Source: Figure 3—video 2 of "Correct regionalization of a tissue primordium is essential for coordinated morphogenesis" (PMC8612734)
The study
The authors film the placode, a flat, nearly circular epithelial primordium from which a salivary gland tube forms, in living embryos. They segment and track cells and compare control embryos with mutants, including mutants of the transcription factor Huckebein (hkb).

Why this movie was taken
It is one of the longer control movies used for strain rate analysis (ExpID0690), for comparison with hkb mutants. Genotype: sqh[AX3];;sqhGFP, UbiRFP. Left panel: cell membranes (Ubi-RFP-CAAX). Right panel: the same field, non-muscle myosin II (sqhGFP, tagged regulatory light chain). Contrast is inverted, so dark means more signal. The paper's convention is anterior left, dorsal up. Images are projections of confocal z-stacks. The printed clock (min:s) runs from -16:00 to 78:24, with zero a developmental reference point set by the authors; about 61 distinct time points, roughly 1.6 min apart if evenly spaced, many repeated in the file. Scale bar 20 µm. The placode is not outlined or labelled.

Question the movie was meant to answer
How do cell shapes, cell arrangement and myosin II in the placode change over time in a control embryo?

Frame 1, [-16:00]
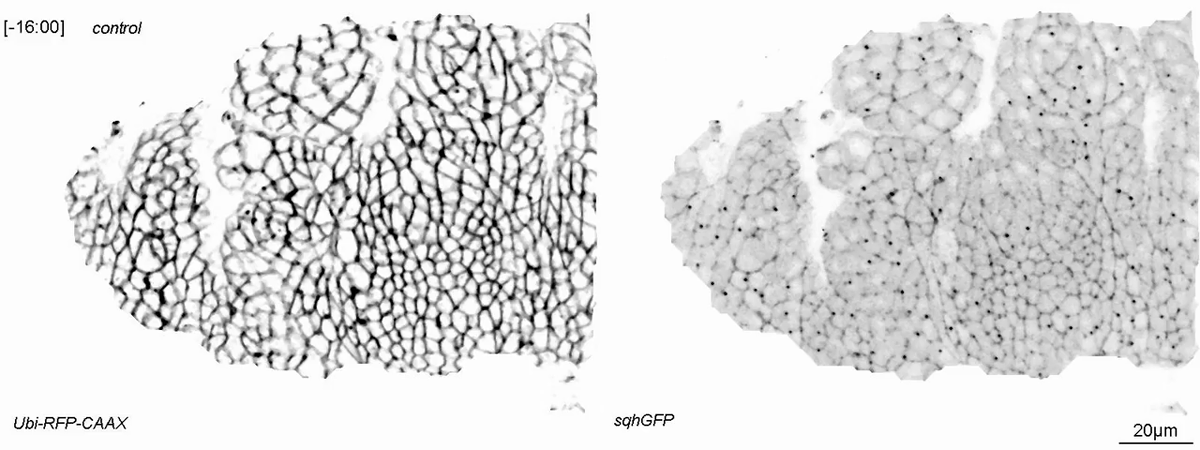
The salivary gland placode is a flat disc of about 100 epithelial cells on each side of the ventral labial region, and its secretory cells make a tube without dividing. In earlier work, cells near its dorsal-posterior corner constrict their apices and become wedge-shaped, driven by pulsing apicomedial actomyosin. Cells farther away exchange neighbours and converge toward the pit, while junctional myosin, including a cable around the placode, adds tension. Huckebein helps set where this begins, so this control gives the normal pattern of cell shape change, intercalation and myosin against which hkb mutants can be judged.

At -16:00 the tissue appears to be before invagination. The unmarked placode is probably the field of small, closely packed apices in the posterior ventral part of the view, where membranes form a continuous mesh with no pit. Its future pit region and its ventral part still have similar apices, about 13 µm² in the median. Myosin II is low and mostly outlines junctions, with no evident medial enrichment, but short smooth stretches already run along the dorsal-posterior edge. Its scattered puncta also lie outside this field and are probably remnants of cleavage furrows, as described for this marker (PMC3562440). Furrows already separate the head segments, and the few large, rounded cells beside the anterior furrow may be in mitosis.

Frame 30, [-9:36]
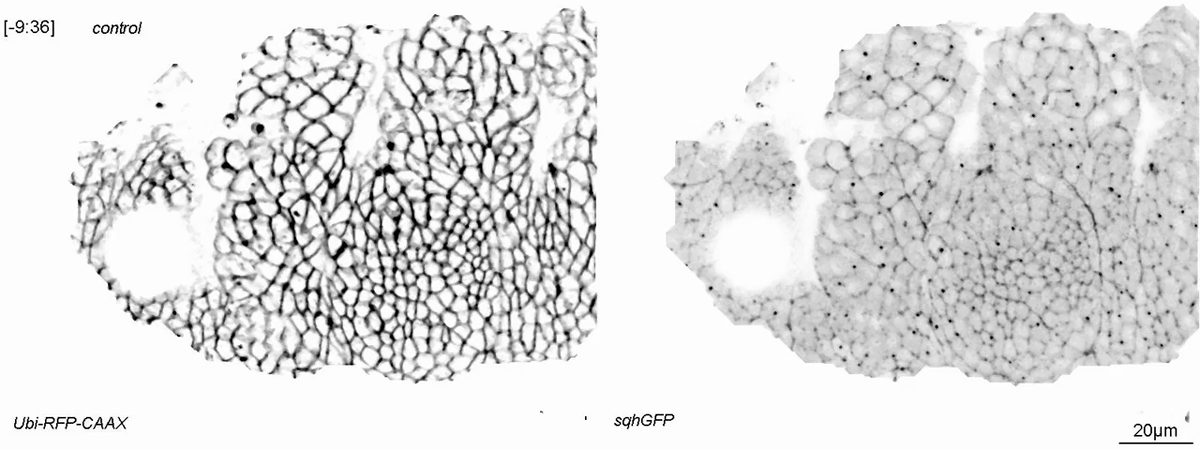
The placode is now marking itself off mechanically from its neighbours. The short myosin II stretches of -16:00 join by -14:24 into a smooth arc of aligned cell edges, and by -9:36 the arc is darkest on the dorsal-posterior side. In earlier work the placode cable reuses two retained parasegment-boundary cables and links them by a new dorsal stretch (PMC3562440), so this arc is probably an inherited line being strengthened and extended. Such straight, shared edges suggest line tension, though tension is not measured here.

Inside the arc, apical constriction has probably started weakly. Apices near the future pit shrink from a median of about 13 to 10-11 µm² while ventral ones stay near 13-14 µm², and junctional myosin rises slightly around the small apices. I see no pit and no clear medial myosin.

At the anterior margin of the placode, a large round cell with little myosin is replaced at -11:12 by two smaller round cells, with one myosin punctum between them at -9:36, so it divided. The largest rounded cell beside the anterior furrow probably also divided by -9:36. The gap in the most anterior segment appears in one step in both channels without a myosin ring, so it is probably tissue missing from the projection, not a wound.

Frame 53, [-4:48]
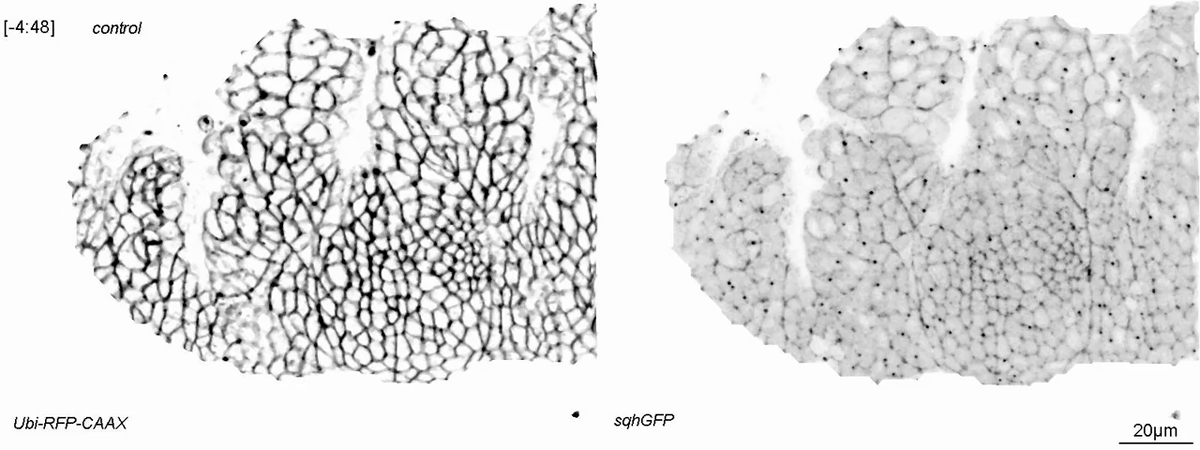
The placode is becoming more asymmetric: cells in its dorsal-posterior part now have the smallest apices, while cells toward its anterior and ventral sides stay larger. The difference was already emerging at -9:36; by -4:48 the apices just inside the posterior boundary have a median of about 9 µm², against about 15 µm² ventrally. Cells followed individually also shrink, so neighbour exchange alone cannot explain the cluster. This is probably early apical constriction where the pit is expected, though these views cannot exclude some effect of tissue curvature. Myosin II is also a little stronger around these apices, mainly at junctions. I cannot resolve clear apicomedial networks, and there is no pit yet.

Myosin remains along the straight posterior boundary, and a fainter line marks the anterior side, consistent with a cable still assembling unevenly around the placode.

The most anterior gap is filled by intact epithelium in one step at -8:00, confirming it was not a wound. Two smaller rounded cells beside the anterior furrow stay round to -6:24 without visible cleavage, so rounding at that edge need not mean mitosis.

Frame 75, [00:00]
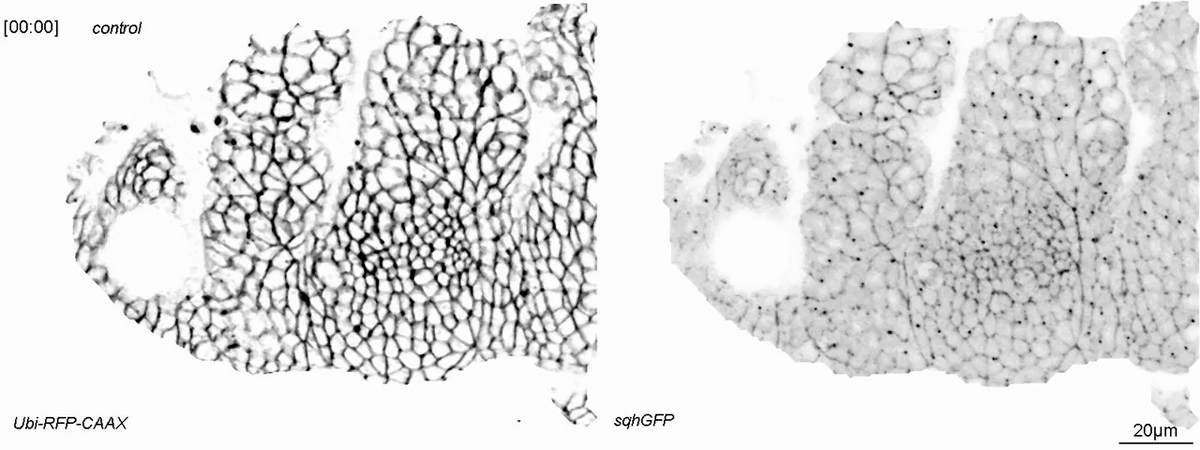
Apical constriction in the placode is strengthening and becoming more focused. At 00:00 the dorsal-posterior apices have a median near 8 µm², while ventral apices have widened from about 13 µm² at the start to about 17 µm², perhaps because they are being stretched. Myosin II is denser over the small-apex cluster than at -4:48 and weaker ventrally, which supports the earlier guess that the pit will form here. Some myosin patches may lie over the apices rather than on junctions, but medial and junctional pools cannot be separated reliably. The sheet has no visible pit. In earlier work with such movies, time zero was set just before the first curvature change (PMC6089598), which fits cells building contractility before the surface opens inward.

The posterior boundary keeps its myosin line, now more continuous beside the cluster, as expected if its cells are reinforcing the cable.

Just inside the anterior myosin line, one cell rounds up by -3:12 with little cortical myosin and by 00:00 elongates into two pale lobes, so it is probably entering cleavage. The anterior gap returns in one step, again fitting missing projection.

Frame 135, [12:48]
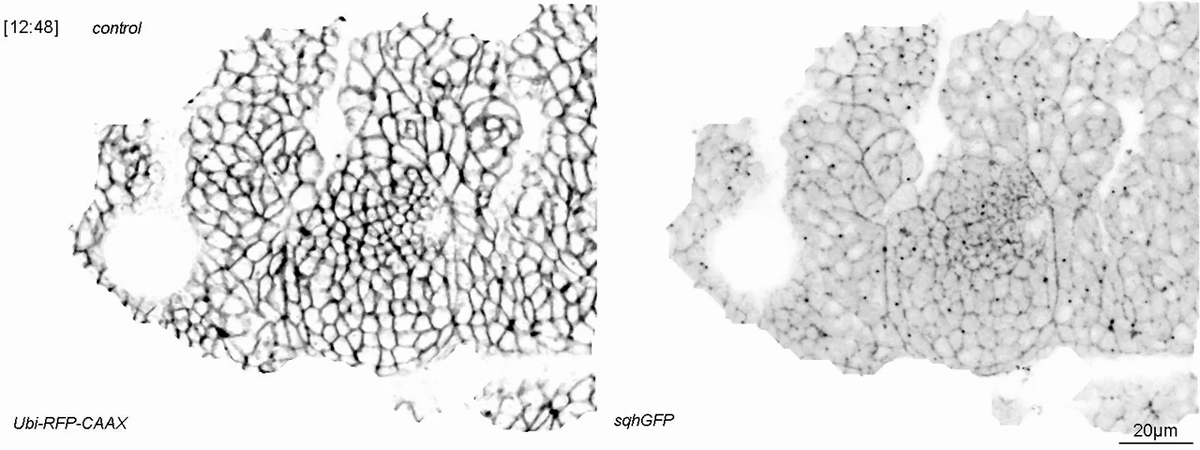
The placode has probably begun to bend inward at its dorsal-posterior corner. From about 04:48 to 06:24, membranes fade in a small patch just inside the posterior boundary, and this pale patch persists to 12:48 as the smallest apices become arranged in an arc along its anterior and dorsal sides. The likely reading is that the first constricted cells are dipping below the projected surface, forming a shallow pit. Lost signal in a surface projection cannot prove depth, and a local fold could look similar.

Myosin II supports this: by 12:48 its densest meshwork lies over the apices anterior and dorsal to the patch, where signal rises through this interval while ventral signal does not. This probably includes apicomedial myosin, though junctional myosin in such small cells would look much the same.

One probable neighbour exchange can be followed ventral to the cluster: a myosin-lined contact shrinks to a four-cell vertex by about 11:12, and the flanking cells touch by 12:48 to 14:24.

The cable is more evenly built, with a straight anterior line clear by 08:00. Its distance from the posterior line stays near 46 µm. The rounded cell just inside the anterior line splits into two small round cells at 01:36, confirming division there.

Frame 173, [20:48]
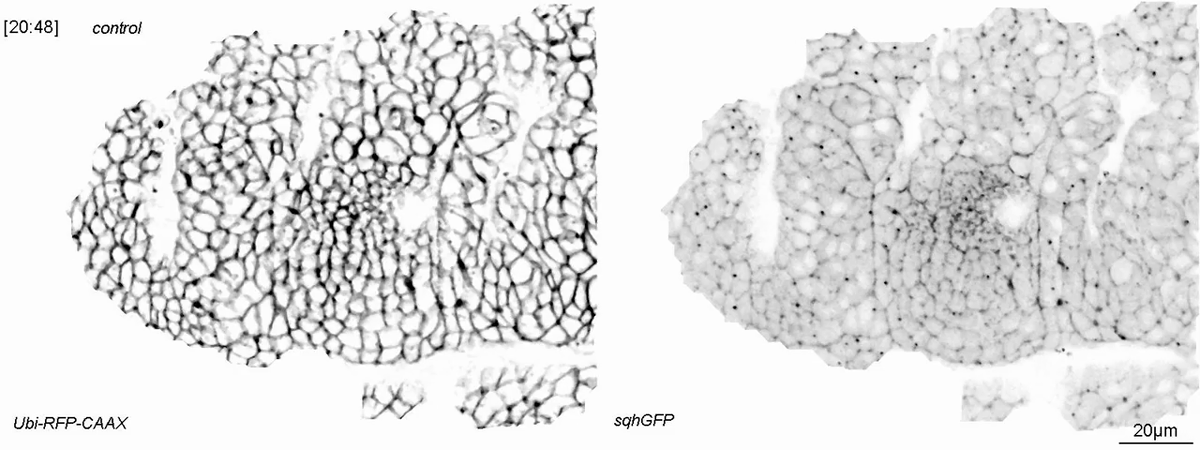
The pit is probably deepening at the dorsal-posterior corner. The pale patch where membranes left the projected surface persists in every time point and by 20:48 is a larger, sharply rimmed hole in both channels. This strengthens the invagination reading, although depth is still inferred. Anterior and dorsal to it, tiny apices carry a coarser, patchier myosin II meshwork, probably including apicomedial networks that recruit more cells into constriction.

Ventral placode cells keep wider apices and only begin to line up toward the pit: cell edges pointing at the pit, as common as those across it until 19:12, are slightly more common by 20:48. Myosin lies on both kinds of edge to a similar degree, so it does not by itself show which way junctions shorten. Pull from the pit or convergence by intercalation could both begin this alignment.

The cable shows a smooth dorsal arc by 17:36, linking to the posterior line, while anterior-posterior placode width falls only from about 46 to 44-45 µm. Just dorsal to this arc, low-myosin cells become large and round from about 14:24 to 16:00, and by 20:48 pairs of smaller cells with thick shared membranes lie there, so some probably divided.

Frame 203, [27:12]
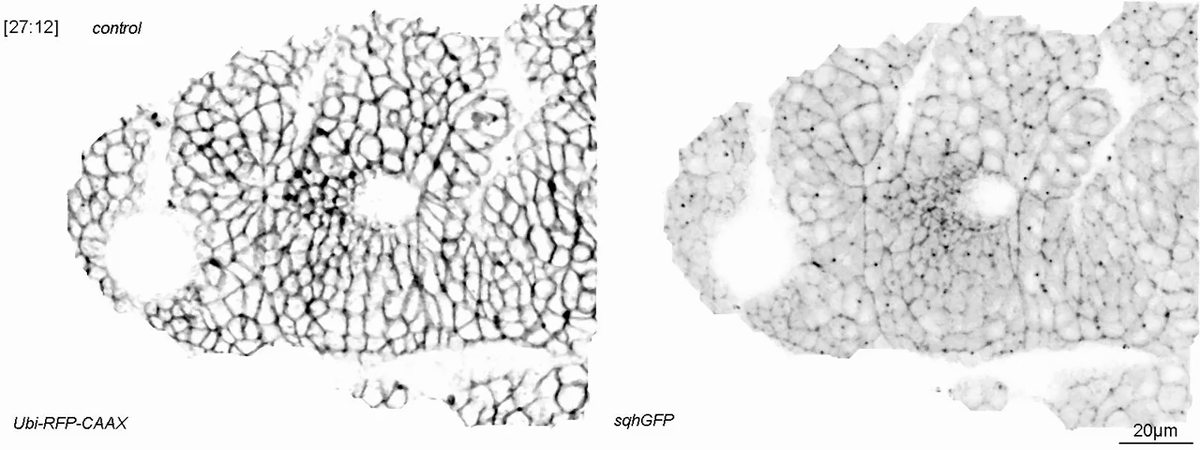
The pit is taking in the placode's first constricted cells. Its opening roughly doubles, from about 80 to 170 µm², between 20:48 and 24:00, then changes little to 27:12. At 20:48 a strip of tiny, myosin-rich apices lay along its dorsal side; by 27:12 larger, low-myosin cells lie almost at that rim, so most of the strip has probably been internalised. Projection depth also affects the apparent opening.

Myosin II is now densest in the small apices anterior to the pit, probably the next cells to constrict. Ventral cells are longer and aligned radially toward it, and edges pointing at the pit now outnumber those across it by about 1.6 to 1, which fits pull from the pit, intercalation or both. The anterior and posterior myosin cables remain, and the distance between them begins to fall, from about 44-45 to 42 µm, so the placode is starting to narrow as cells leave.

At the anterior-dorsal corner, neighbouring cells outside the placode fan into a point where myosin lines meet. This may be a tension focus or the furrow deepening. The large anterior gap appears in one step without a myosin rim, again fitting missing projection.

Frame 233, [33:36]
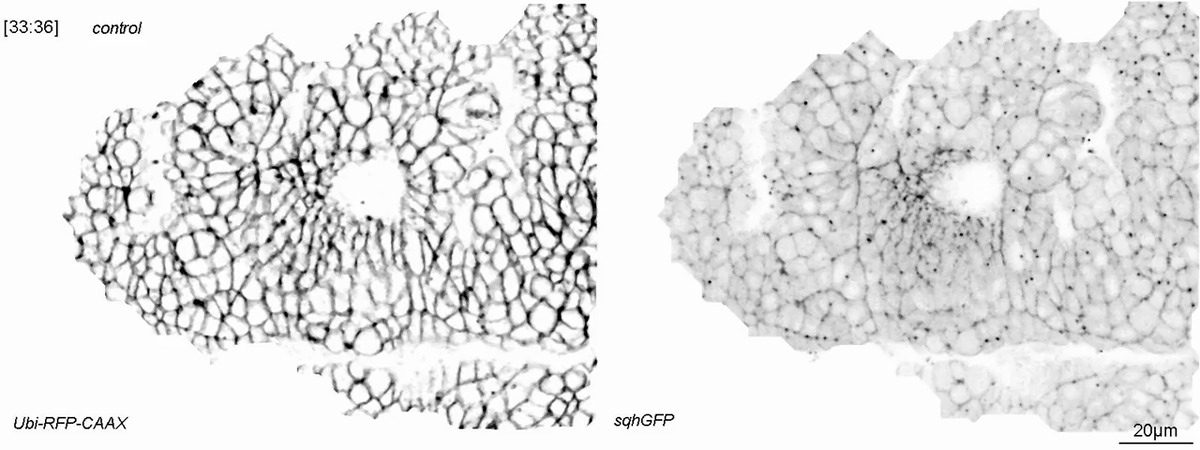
The placode is feeding its next cells into the pit from the anterior side. The strip of small apices between the pit and the anterior-dorsal corner narrows, while the opening grows from about 170 to 270 µm², largely toward it. Apices there change from a compact cluster at 27:12 to narrow files pointing at the rim by 33:36. Constriction and pull from the invaginating cells could both produce this, as could cell rearrangement; individual neighbour exchanges remain unresolved.

Myosin II becomes concentrated close to the anterior and dorsal-anterior rim. Farther ventral, cells elongate toward the pit, so that edges pointing at it outnumber those across it by more than two to one, and myosin lines many of them. A myosin-rich strip remains along the dorsal-anterior rim, so internalisation of the dorsal strip was incomplete at 27:12.

The cable also closes in: its dorsal-anterior stretch becomes clearer from 30:24, and the posterior line shifts anteriorly faster than the anterior one does, so the field between them narrows from about 42 to 39 µm. The large anterior gap refills with intact epithelium in one step by 33:36, again excluding a wound.

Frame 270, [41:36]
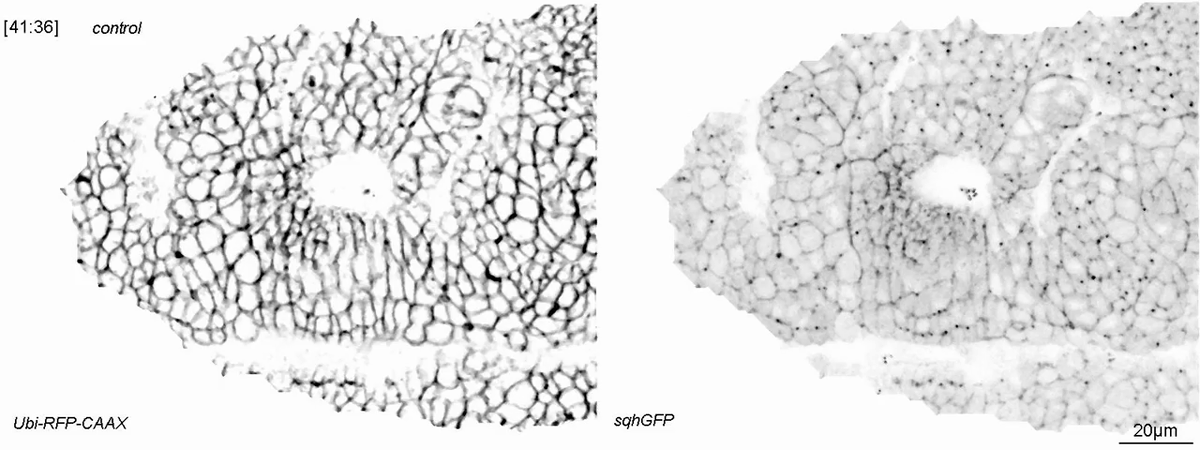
The pit now seems to draw mainly on the ventral and anterior placode, as the dorsal supply runs out. By 41:36 little myosin II remains along the dorsal rim, where larger, low-myosin cells almost border the opening. The remaining strip has therefore probably gone in. The opening also becomes longer along the anterior-posterior axis, extending anteriorly.

Ventral to the pit, cells change from a loose radial array to long, narrow files pointing at the rim, clearest from 36:48. They are probably stretched by pull from the pit. The field between the anterior and posterior lines narrows further, from about 39 to 36-37 µm, so convergence by intercalation probably contributes, although neighbour exchanges are not followed. Tiny apices and a patchy myosin meshwork, probably partly apicomedial, now lie at the anterior-ventral rim, as expected if constriction is spreading to cells farther from the pit.

The anterior cable sharpens into a straight line that meets its dorsal stretch at a corner. Inside it, a second, fainter myosin arc becomes visible ventrally by 41:36, a few cells short of the midline. Just posterior to the placode, separate gaps in the surface join into one groove, probably the segmental furrow deepening.

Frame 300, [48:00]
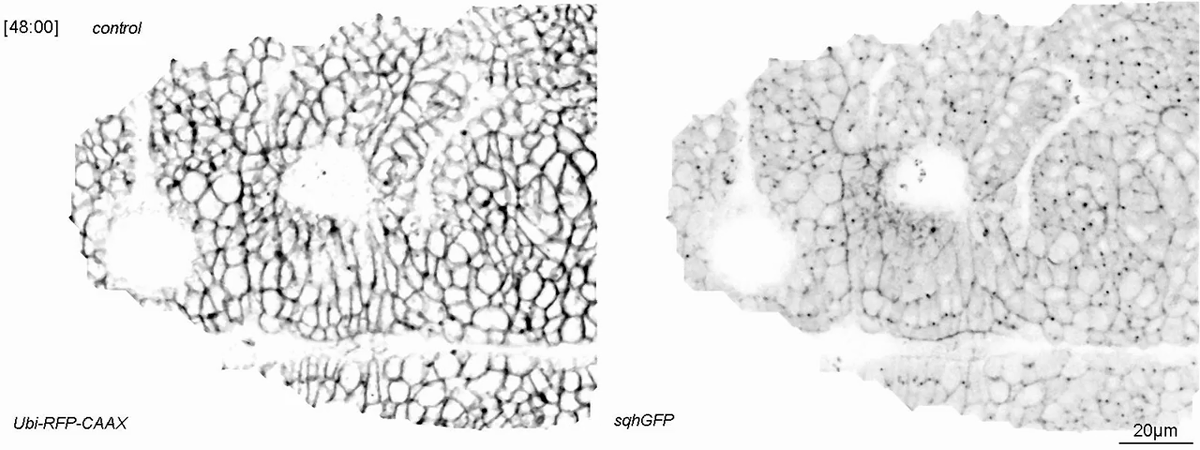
The pit is now consuming the anterior placode: the strip of small apices between its rim and the anterior myosin cable thins steadily from about 15 to 9 µm, while the cable itself hardly moves. Cells at that edge are therefore probably constricting and passing inward. The opening looks largest at 48:00, but the projection can exaggerate its size.

Myosin II, a broad patchy meshwork at 41:36, is concentrated by 48:00 in a thinner band along the anterior and ventral rim. This fits contractile cells leaving the surface while a smaller group beside the pit stays active; its medial and junctional pools remain unresolved.

The inner myosin arc is clearer and lies closer to the pit: the distance from rim to arc falls from about 27 to 21 µm, while cells between the arc and the midline lengthen. It encloses the cells with higher myosin. In earlier work, cells nearest the ventral midline become duct and internalise only after the secretory cells (PMC12043239), so this arc is probably the secretory-duct border. The posterior line also moves toward the anterior one, to about 34 µm. A curved myosin line beside the midline is probably the outer cable's ventral stretch. The large anterior gap appears in one step without a myosin rim, again fitting missing projection.

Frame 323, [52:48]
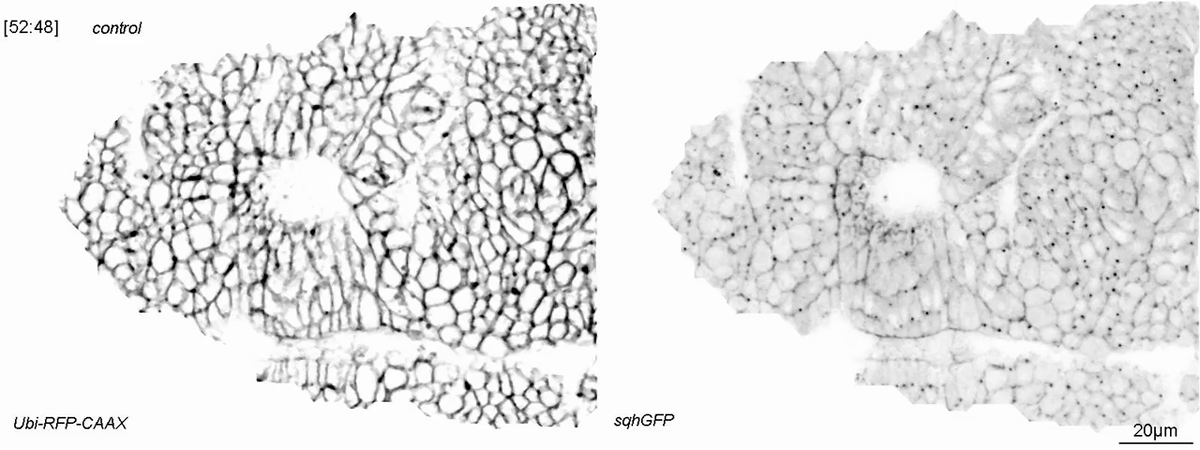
The pit is still drawing in the anterior and ventral placode, but its mouth does not widen. It shrinks on the posterior side between 48:00 and 49:36, just as the large anterior gap refills in one step, so part of the late enlargement noted at 48:00 was probably projection depth. The whole field still converges: the posterior line moves toward the anterior one, from about 34 to 30 µm apart. Large, low-myosin cells border the posterior rim by 52:48, suggesting that few placode cells remain on that side.

Myosin II stays concentrated in the small apices at the anterior and ventral rim, and by 51:12 the anterior cable turns a sharp corner into its dorsal stretch. The inner contour is now more complete, with an anterior limb parallel to the cable that turns a corner into the scalloped ventral arc. Near that corner, cells lose their tidy files and their membranes blur, perhaps because their apices are tilting inward or rearranging.

Just anterior to the cable, large round cells narrow or become bilobed at 49:36, and paired cells separated by thick membranes occupy their place by 51:12. This is probably cell division outside the placode, although no myosin ring is resolved.

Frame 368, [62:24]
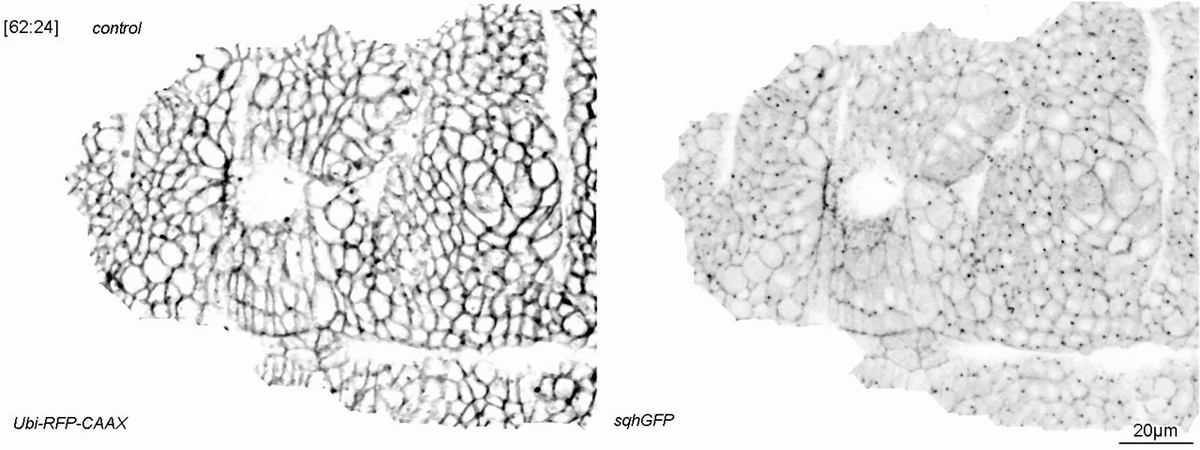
The pit has nearly used up the anterior placode. At 52:48 a narrow band of small apices still separated its rim from the anterior cable; by 62:24 the rim almost touches the cable. Two myosin II lines are involved: from 57:36 the inner contour's anterior limb darkens and runs beside the outer cable, and by 62:24 they nearly merge into one short, dense line with matching thick membranes. Cells between pit and inner line have probably passed inside. This could be tension drawing the last cells together, or junctions stacked at a steep fold.

The pit's mouth shrinks by about a quarter, so internalisation continues without a larger opening. The whole field converges strongly, from about 30 to 23 µm between anterior and posterior lines. The myosin-rich domain between rim and inner arc loses roughly half its surface area and shortens from about 20 to 14 µm, while rim to midline stays near 30 µm. The cells between arc and midline therefore stretch rather than enter, as expected of duct precursors. Neighbour exchanges remain unresolved.

In the next segment, two large oval cells or clusters wrapped by crescent-shaped neighbours persist throughout without cleavage, making mitosis unlikely; they may be sensory precursors.

